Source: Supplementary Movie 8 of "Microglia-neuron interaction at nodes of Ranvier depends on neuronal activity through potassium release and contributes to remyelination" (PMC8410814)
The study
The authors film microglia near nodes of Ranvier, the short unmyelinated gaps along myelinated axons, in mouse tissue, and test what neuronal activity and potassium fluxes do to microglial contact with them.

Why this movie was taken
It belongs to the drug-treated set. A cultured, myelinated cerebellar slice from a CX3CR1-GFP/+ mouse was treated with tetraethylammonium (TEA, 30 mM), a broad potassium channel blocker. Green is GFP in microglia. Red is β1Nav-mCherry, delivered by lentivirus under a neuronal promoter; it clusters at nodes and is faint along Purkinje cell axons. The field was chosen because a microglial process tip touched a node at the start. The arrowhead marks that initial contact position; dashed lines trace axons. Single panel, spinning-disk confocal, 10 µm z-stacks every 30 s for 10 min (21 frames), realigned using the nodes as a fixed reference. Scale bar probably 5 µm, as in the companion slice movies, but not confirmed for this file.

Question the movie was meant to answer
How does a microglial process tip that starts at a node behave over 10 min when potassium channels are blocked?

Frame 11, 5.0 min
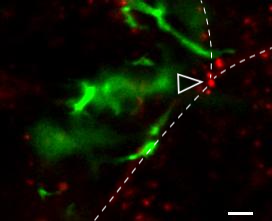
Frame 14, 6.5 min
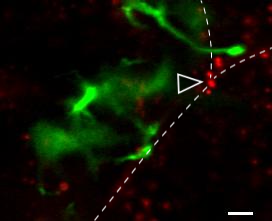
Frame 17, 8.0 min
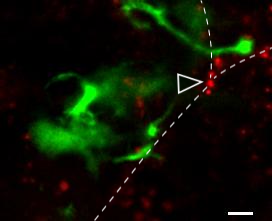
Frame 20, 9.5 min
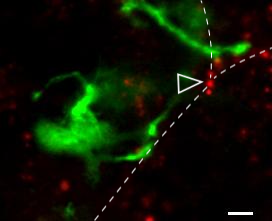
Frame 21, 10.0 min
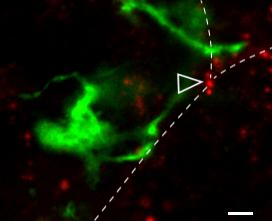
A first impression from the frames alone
The second process keeps a fixed bend beside the node while its tip grows, bulges and retracts. From 5.5 min the process turns sharply where it meets the traced axon. That bend stays in essentially the same place to 10.0 min, while the tip beyond it advances, swells into a bulb and draws back. The end of the process lay at about the same point at 2.5-4.5 min. The notes treat this process as passing exploration. A stationary pivot suggests instead that the shaft sticks beside the node or axon while the tip keeps exploring, so contact under TEA may have become en passant rather than being lost. Counting only tips at the arrowhead would miss it. The anchoring is inference; the fixed bend is visible.

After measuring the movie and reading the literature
Fixed kink near node, but not shown node-specific
One microglial branch keeps the same kink beside a nerve-fibre node while its tip grows and shrinks, but the kink was already there before another branch lost its contact, two branches elsewhere (one without the drug) behave similarly, and whether the branch is stuck to the node was not testable.

Two decisive tests could not be run: depth of the shaft relative to the node, and bend frequency at nodes against elsewhere with and without TEA. What follows concerns one process in one movie.

Microglia search tissue with thin processes whose ends grow and shrink. Here the process that first touched the node leaves by 2 min. A second process crosses the traced axon just above the upper sodium-channel cluster. The first reader saw a fixed bend there and proposed that the shaft had stuck.

The bend is real. In 10 of 10 frames from 5.5 min the process turns 33-43 degrees, its vertex staying within about 0.6 um vertically, while the tip advances about 5 um, swells and draws back. But a faint kinked thread lies on the same course from the first frame, and GFP-bright cytoplasm withdraws and returns along it. So contact did not convert from tip to shaft; this is a different process on a pre-existing path.

Is the bend pinned? The evidence is mixed. The bend moves less than the shaft immediately on either side, which favours some local hold. A stretch about 4 um proximal is as still or stiller, so the bend is not uniquely fixed. Two of two comparison processes away from marked nodes also hold a curve while their tips travel: one at the left of this movie, one in untreated Movie 5. Both were picked by eye, the first wanders sideways more than the node bend, and neither excludes unlabelled partners. Movies 6 and 7 offered no comparable process.

Closeness to the node is also unsettled. At half maximum a 0.4-1 um gap separates shaft and cluster in 8 of 10 frames; a side bud overlaps it in two. Adjacency under a one-pixel rule ranges from 3 to 21 of 21 frames with threshold. Shaft brightness rises as the cluster dims in both halves, with a reset at 5 min, which suggests focal drift and different depths without proving it.

The paper prints this process unmarked in Fig. 6D and plots tips only. Its contact rule would admit a shaft, and it says that thick processes at nodes are mostly non-moving. Stable regions with motile fine processes are described in PMC12993954. What is left as new is the description of one thin shaft.

I infer ordinary surveillance along a persistent course (about 65%); adhesion stays possible (about 15%). A TEA-induced switch to en passant contact has no support here. The brief side bud is the detail worth checking in raw stacks.

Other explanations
1. Shaft adhesion to the node or axon (first reader), about 15%. For: local minimum of movement at the bend (22), edge 0.4-1 um from the cluster, overlap in 2 of 10 frames (12). Against: a proximal stretch is as still or stiller (22), a gap in 8 of 10 frames at half maximum (12), similar bends elsewhere in 2 of 2 processes (31). Depth untested. TEA converting contact to en passant: below 5%, since the bend exists at t=0 on a different process from the one that lost contact, and Movie 5 has an elbow without TEA.
2. Shaft and cluster at different depths, crossing only in projection, about 40% (compatible with the leading reading or rival 1's failure). For: bend GFP rises as upper-cluster red falls in both halves (r -0.81, -0.77), upper cluster recovers 88 to 136 at frame 11; across 57 red spots the slopes of the two halves correlate (0.58) and oppose the jump (-0.63) (31); blurred processes change at frame 11 (13). Against: the median spot barely changes (0.95 to 1.01, 31); trends can correlate by chance; bud and tip change shape.
3. Registration artefact, about 3%: the two clusters shift apart by only a few px (6) while the tip moves 26.
4. Red bleed-through as overlap at frames 19-20: unlikely; green in the cluster box is 4-10 before and 30-32 then, while red falls (12).

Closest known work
PMC8410814 (opened; source and nearest): same movie; tip contacts, and non-moving thick-process contacts at nodes. Left as new: only the description of one thin shaft holding a bend near a node while its tip moves.
PMC12993954 (opened): slice microglia at 30 s for 10 min, maps stable, extending and retracting regions; higher-order processes are more motile and filopodia highly dynamic. No nodes or TEA.
PMC6551421 (opened): microglial pseudopodia apposed to nodes and myelin in fixed rat tissue; no dynamics.
PMC5783715 (abstract and one passage): THIK-1 block reduces ramification and surveillance; no bends.
PMC8128155 (abstract only): review of microglial processes on axonal segments.

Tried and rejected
V-fit of the ridge: unstable along x, failed at frames 3-4, replaced by path tracing (22). First bar measurement contaminated by other overlay (158 px), corrected to 25 px (22). Pixel-adjacency scoring ranges from 3 to 21 of 21 frames by threshold (31), so no contact duration is claimed. "The bend is less still than the proximal shaft" was dropped as an argument against anchoring: it holds for frames 12-21 but vanishes in 13-20 and in the cluster frame, and the bend is a local minimum (22). Refocus test on 57 spots suggestive only (31). Movie 5 elbow detection left the x 57-60 window in frames 1, 6, 7 and 10 (31), mostly by hopping to neighbouring blobs. Searches 20, 29, 34 and 35 gave few relevant open papers; Bernier 2019 seen only as a citation (38). Movies 1-4 not opened.

